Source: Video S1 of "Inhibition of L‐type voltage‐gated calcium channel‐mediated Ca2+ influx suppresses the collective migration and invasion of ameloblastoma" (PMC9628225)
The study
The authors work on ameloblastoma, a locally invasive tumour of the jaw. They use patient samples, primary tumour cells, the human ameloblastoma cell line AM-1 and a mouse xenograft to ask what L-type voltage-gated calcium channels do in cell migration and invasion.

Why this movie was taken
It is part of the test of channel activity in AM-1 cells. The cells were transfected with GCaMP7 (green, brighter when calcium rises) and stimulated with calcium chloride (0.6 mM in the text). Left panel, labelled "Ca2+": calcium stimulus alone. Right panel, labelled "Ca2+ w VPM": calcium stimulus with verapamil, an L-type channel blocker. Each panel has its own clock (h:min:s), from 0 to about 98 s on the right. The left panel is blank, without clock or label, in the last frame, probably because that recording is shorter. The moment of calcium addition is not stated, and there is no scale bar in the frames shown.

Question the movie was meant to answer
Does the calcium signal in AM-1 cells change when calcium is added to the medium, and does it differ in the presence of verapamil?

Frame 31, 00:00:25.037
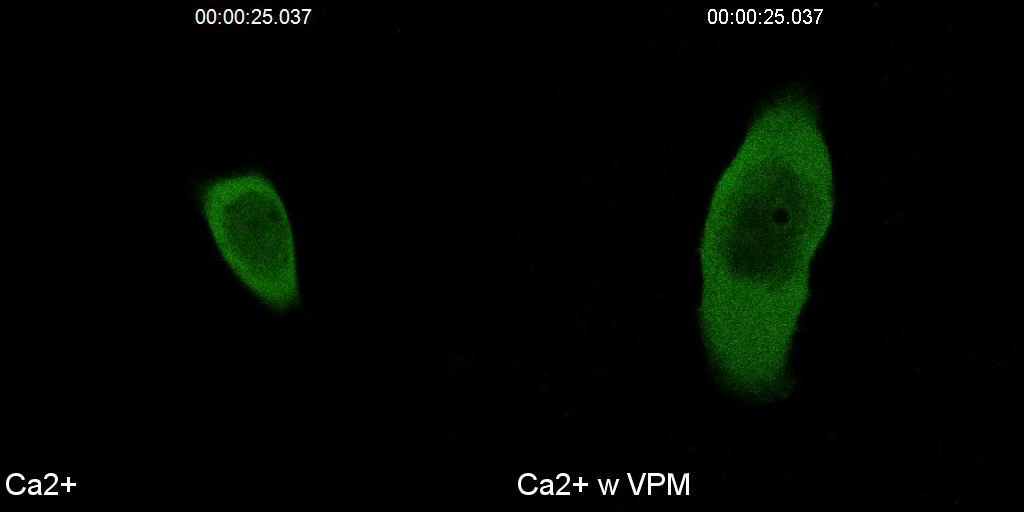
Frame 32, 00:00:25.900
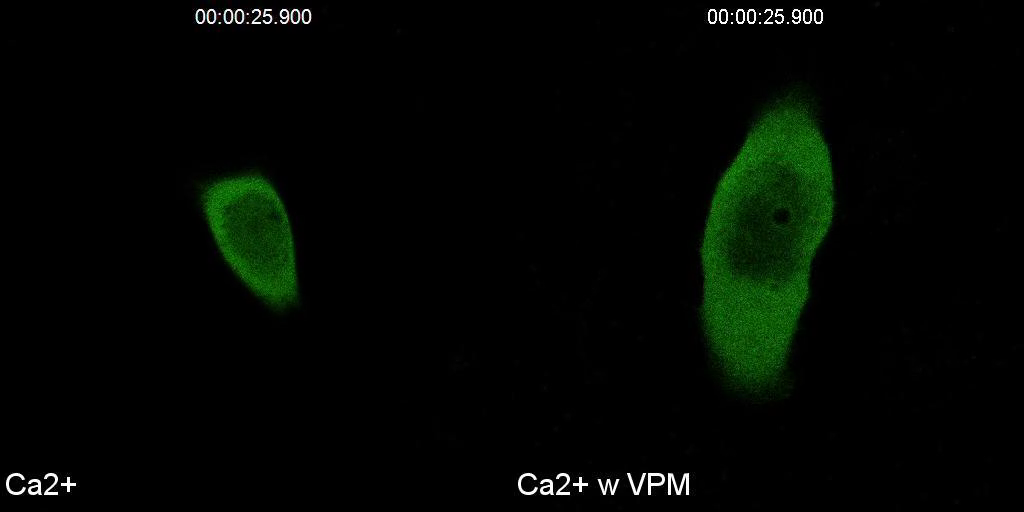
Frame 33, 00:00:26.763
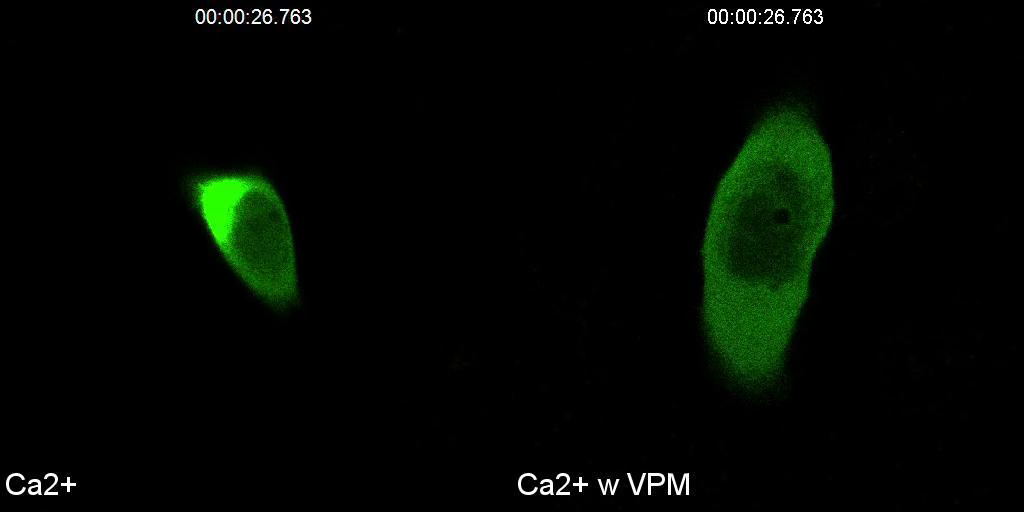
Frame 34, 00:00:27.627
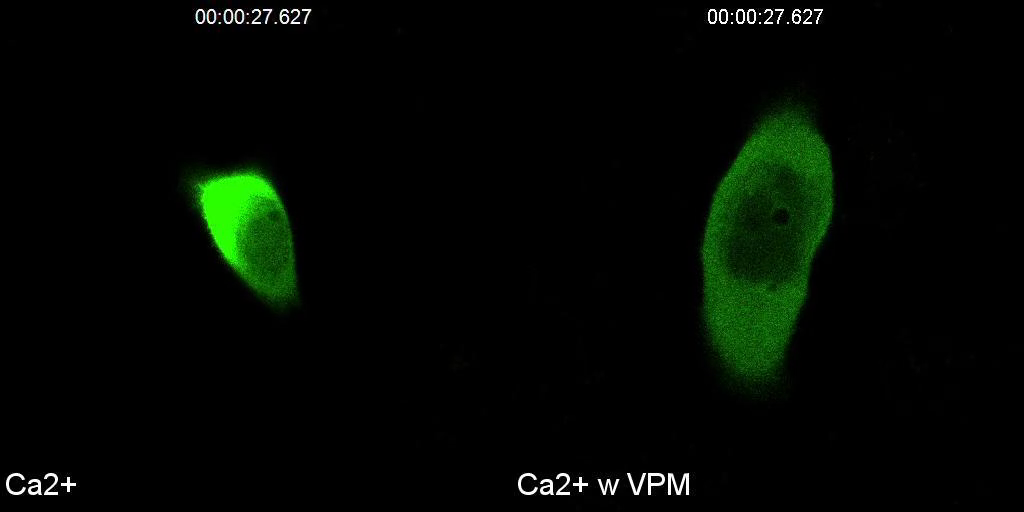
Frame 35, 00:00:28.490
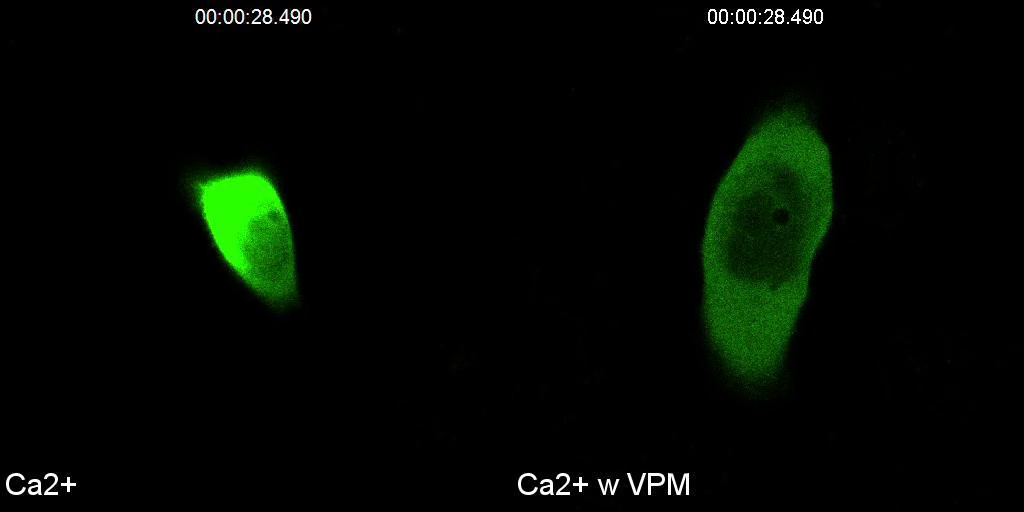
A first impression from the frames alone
Calcium surge starts on one side, at the corner bearing a faint spur, not around the whole membrane. Seen: between 25.9 and 26.8 s the cytoplasmic wedge between this corner and the nucleus saturates, while the opposite flank and tapered end stay near rest in the same or neighbouring scan lines. One scan later the front has reached the other shoulder. A faint haze projects outward from the same corner in the first frames and becomes clearer during the surge, so it may be a thin process or lamella. Inference: bath calcium reaching evenly distributed channels should raise the whole margin together. The pattern therefore suggests clustered channels, a local ER release site, local membrane stress or uneven delivery. In a study of migration and invasion, a calcium source at a protrusion would matter, but the movie does not show whether this corner is a leading or trailing edge. Saturation and the sub-second frame interval hide the exact origin.

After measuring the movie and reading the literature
Calcium surge starts at one cell end
In both unblocked tumour cells filmed, the calcium signal after calcium was added began at one end of the cell, in one of them in a thin tail, and weakened towards the far end; why it begins there is untested.

The cause cannot be settled from these files: no store-emptying test, no staining of the imaged cells, no known delivery direction, and only two unblocked cells. What can be settled is where the signal starts, and it is one-sided in 2 of 2 unblocked cells and 3 of 3 events.

In the AM-1 cell nothing changes until frame 32. In frame 33 the upper-left end is saturated while the opposite shoulder, in the same scan rows, is still at rest. The tapered tip responds many frames later and weakly. The front had already covered about 45 px when first caught, so the source is an end of the cell, not a corner point. The spur is not a useful landmark: the tip, which responds last, carries the same resting haze.

In Video S6 a primary cell has a thin tail. Its signal triples at frame 25 while the neck barely moves, and a second burst starts there at frame 32, with the neck following one frame later. The body was still to within 0.2 px. The far side hardly responds. One measurement goes against a simple spread from the tail: in frame 26 the neck becomes its own bright spot while the distal tail dims. A second site, or release that renews itself locally, is likely.

The drug panels are weaker controls than they look. Neither verapamil cell has a fast local surge. But the S1 panel contains a focus change, the S6 panel a slow late rise, larger on one side, and in Fig. 5D several treated cells still reach two to threefold.

L-type channels gathered in processes remain a fair candidate at about 35%, with local store release close behind at 30%. Geometry alone fits the tail but not the AM-1 cell, where the narrow end lagged.

The paper already points this way. It stains Cav1.2 at filopodial tips, and its graphical abstract draws calcium entering at a protrusion tip. Fig. 5B prints a bright tail without comment, while Fig. 2B skips the onset. The spatial order itself is neither described nor measured in the passages read. The nearest published result is L-type entry at cancer-cell filopodia, with process-first entry after calcium re-addition in growth cones. What is left as new is the timing within two ameloblastoma cells: one end first, body later. It is a modest new case of a known kind.

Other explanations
Probabilities are for the cause of the one-sided start and add to 100 with the 35% for L-type clustering. 
Local store release (IP3 receptor, CaSR, or calcium-induced release), 30%: for, abrupt onset, separate neck hotspot in S6, lag after the nominal 10 s addition (about 17 s in S1, about 10 s in S6), incomplete verapamil block; against, verapamil suppression on average. Test missing: store depletion. 
Process geometry with uniform entry, 20%: fits the S6 tail; against, in S1 the tapered end responded last and least. Test missing: membrane-tethered sensor. 
Uneven delivery, 10%: delivery direction unknown; the second S6 burst from the same tail and the several-second spread in one cell count against it; not excluded for S1. 
Local membrane stress or leak, 5%: S1 returns from 197 to 69, close to its starting level. 
Scan, focus or compression artefact for the onset: below 2%. Focus does affect other parts: the S1 verapamil panel rises about 20% in frames 30-40, the outline shrinks, and all reverses at frame 41.

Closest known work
Nearest: PMC5146291 (opened): L-type channels in breast and pancreatic cancer cells, calcium entry at filopodial tips, BAY K8644 raises GCaMP6s signal in body and tips. Same channel class and idea; differs in cells and stimulus, and imaged every 5-10 s by TIRF. Left as new: a sub-second-interval record in two ameloblastoma cells of one end or tail rising before the body. PMC3907062 (opened): growth-cone filopodia; calcium re-addition after store depletion gives local, often tip-first, oscillating entry. Same process-first site; differs in needing STIM1/TRPC1 and in being independent of growth-cone transients. PMC4300085 (opened): model of abortive versus propagating waves; similar fading spread, not these cells. PMC9440535 (opened): same tumour, Fluo-4 with K-gluconate depolarisation, BAY K8644 and verapamil; passages read give no onset site. PMC5052029 (abstract only): voltage-gated calcium channels in thin processes of NG2 glia.

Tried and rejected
Raster timing: rejected, the opposite side of the same rows is silent. Subthreshold rise at the corner in frame 32: a few percent at most and not confined to the corner. Spur as landmark: not upheld. Tail entering focus by whole-cell motion: body shift at most 0.2 px; a tail-only focus change is not excluded. Purely passive spread from one point: not upheld, because of the neck hotspot in S6 frame 26. Verapamil cells as clean negatives: only partly. With interior pixels only, contrast peaks at 3.03 (S1) and 3.41 (S6, frame 27) without drug, against 1.36 at most in S6 with verapamil; S1 with verapamil is 1.22 at frame 32 but 1.75-1.80 at frames 41-43, when focus snaps back. The S6 unblocked cell also gives 3.73 at frame 114, and 1.85 at frame 19 after the focus dip, so late movement contaminates this measure. The S6 verapamil cell rises slowly late on, 1.74x on its lower side against about 1.2x above; calcium or focus cannot be told apart. Delivery direction: not usable. Micrometre speeds: not given.

